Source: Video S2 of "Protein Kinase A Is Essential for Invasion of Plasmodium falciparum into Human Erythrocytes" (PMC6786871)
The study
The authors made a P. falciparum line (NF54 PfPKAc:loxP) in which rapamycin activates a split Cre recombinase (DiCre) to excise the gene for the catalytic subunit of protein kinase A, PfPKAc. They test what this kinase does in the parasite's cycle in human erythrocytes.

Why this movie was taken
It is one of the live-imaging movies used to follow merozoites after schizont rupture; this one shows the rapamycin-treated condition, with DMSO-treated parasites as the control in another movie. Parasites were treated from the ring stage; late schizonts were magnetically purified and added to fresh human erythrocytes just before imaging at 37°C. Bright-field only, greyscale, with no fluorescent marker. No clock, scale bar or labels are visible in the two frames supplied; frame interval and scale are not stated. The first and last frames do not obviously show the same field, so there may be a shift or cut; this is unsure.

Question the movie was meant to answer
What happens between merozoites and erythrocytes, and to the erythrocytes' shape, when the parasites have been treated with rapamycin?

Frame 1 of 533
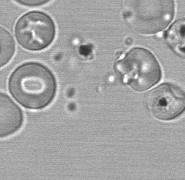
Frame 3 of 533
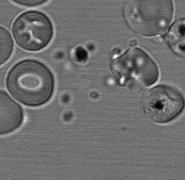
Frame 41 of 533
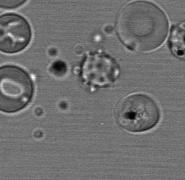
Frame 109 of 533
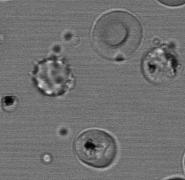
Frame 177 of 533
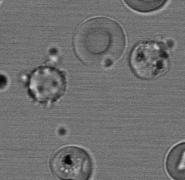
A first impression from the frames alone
Strong deformation passes directly into whole-cell crenation, with no visible entry between. Seen: the puckered, angular cell of frame 3 is a full echinocyte by frame 16, and the earlier notes place onset at about frame 4 and a full crown by about frame 10. Bodies stay outside. Known: echinocytosis usually follows completed invasion after a delay, but can occur when AMA1-RON2 binding is blocked. Inference: these PfPKAc-targeted merozoites can discharge whatever triggers crenation and then stall. The abrupt switch with no resting pause may mean that rhoptry discharge or calcium entry overlaps with deformation. Contacts before frame 1 are missing, so the true delay is unknown.

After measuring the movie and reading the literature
Red cell crenates while merozoites still deform it
In one of two filmed red cells, a cell already strongly bent by several kinase-deficient malaria parasites turned spiky within about 10 seconds with no visible parasite entry, a sequence the source paper itself prints as timed stills.

The tests this finding needs, a discharge or calcium marker, a 3D view and footage from before contact, cannot be run on this material. What follows concerns one cell.

A malaria merozoite normally bends its target red cell, pauses, enters, and only later does the cell become spiky. Here a red cell beside a freshly ruptured schizont is deeply indented by several bodies in frames 1-3, with a smooth far edge. A first projection appears at frame 4, projections reach the opposite side by frames 6-8, the crown is complete by about frames 9-10, and the cell is a round echinocyte by frames 14-16. This is by eye, and the authors mark the same change in their stills. My outline measures moved in the expected direction but failed their controls: a smooth neighbour had the same absolute solidity as the crenated target, and a stellate neighbour's solidity also fell. Neighbours do not crenate by eye, and the bright first frame is a gain change.

The published stills are stamped 0:00, 0:03, 0:07 to 8:52, so one frame is one second. Movie S3 is the same recording, starting 28 s later; it is not an independent repeat and cannot show what preceded frame 1. Its main cell, deformed by what looks like a single merozoite, never crenates in 504 s. So 1 of 2 deformed cells crenated.

Discharge without entry is the likely cause in this cell. R1 or RON2 peptide permits crenation without invasion, and an independent PKAc knockout also crenates cells. Overlap is known too: with R1, deformation continues after the calcium flux and crenation timing is unchanged. The clip does not support a meaningful absence of delay: the cell is strongly deformed in frame 1, several merozoites are attached, and contact is off the record. The simplest reading is discharge before frame 1 while merozoites went on working the membrane. Earlier or hidden entry is less likely, since bodies stay outside and crenation persists at 532 s, but one bright-field plane cannot exclude it.

The source paper prints this transition in Fig. 4D(ii), counts echinocytosis without invasion at 5.7% of attached knockout merozoites, and draws the AMA1/R1 comparison. It does not remark on the missing pause, but its time stamps show it. The DMSO movie ends at 36 s, before crenation, so the figure's 0:28 against this clip is one event against one event of unknown start. The finding is real, essentially already reported, and of low added interest.

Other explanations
1. A parasite entered before frame 1 or out of plane, and this is ordinary post-invasion crenation while other merozoites deform the cell. For: untreated strains crenate on average 31-38 s after internalisation, which could precede the clip; several merozoites are present. Against: no intracellular body seen; still crenated at 532 s, against about 3:17 in the paper's DMSO example; only 1.44% of attached knockout merozoites invaded. About 15%. 
2. PKAc loss shortens the discharge-to-crenation delay. For: the apparent lack of a pause only. Against: contact and discharge times are off the record and no matched control exists; R1 block leaves the delays unchanged. About 6%. 
3. Frames 1-3 are already echinocyte I, so the switch was not filmed. For: puckering at frame 3. Against: smooth far contour in frames 1-2 with the indentation on the merozoite side. About 30%; compatible with the best explanation. 
4. Mechanical, osmotic or light-induced crenation unrelated to parasites. Against: by eye the neighbouring red cells keep their shape. About 3%. 
5. Summed discharge from several merozoites. For: the multiply contacted cell crenates and the apparently singly contacted S3 cell does not. Against: one cell each, no discharge marker. Untestable here; compatible with the best explanation.

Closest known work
Nearest: PMC6786871 (opened; source), same cell, stills and claim of echinocytosis without invasion; it does not comment on the missing pause. 
PMC6530879 (opened, passages; Patel 2019): independent PKAc knockout deforms erythrocytes and induces echinocytosis without invading. Same phenotype; the passages read give no deformation-to-crenation interval. 
PMC8206130 (opened, passages; Geoghegan 2021): with R1, deformations continue after the Ca2+ flux and crenation timing is unchanged; RON3 goes to the host membrane. The same overlap, with R1 instead of PKAc loss. 
PMC4344246 (opened, passages; Weiss 2015): R1, RON2 peptide and cytD give echinocytosis without invasion; Ca2+ signal near the end of deformation. Chemical block. 
PMC9712106 (opened, passages): pre-internalisation timing varies between merozoites; two merozoites on one erythrocyte shown. Different genes. 
Left as new: only the remark that no pause is visible in this one PKAc-deficient event.

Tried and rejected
Local-variance segmentation merged the target with the adjacent infected cell; the polar outline cut across projections. Spot counts did not separate the target from smooth neighbours. Outline solidity and area failed as absolute measures on two neighbouring control cells. Large-template matching of S2 to S3 failed because cells move relative to each other (first part of 37); a small textured strip in frames 100-187 gave a sharp -28 offset. Recovering the pre-frame-1 history from S3 is impossible: S3 begins at frame 29 of this movie. S1 ends too early to be a timing control. Yap et al. on AMA1 deletion, cited by the source, was not found and not read.

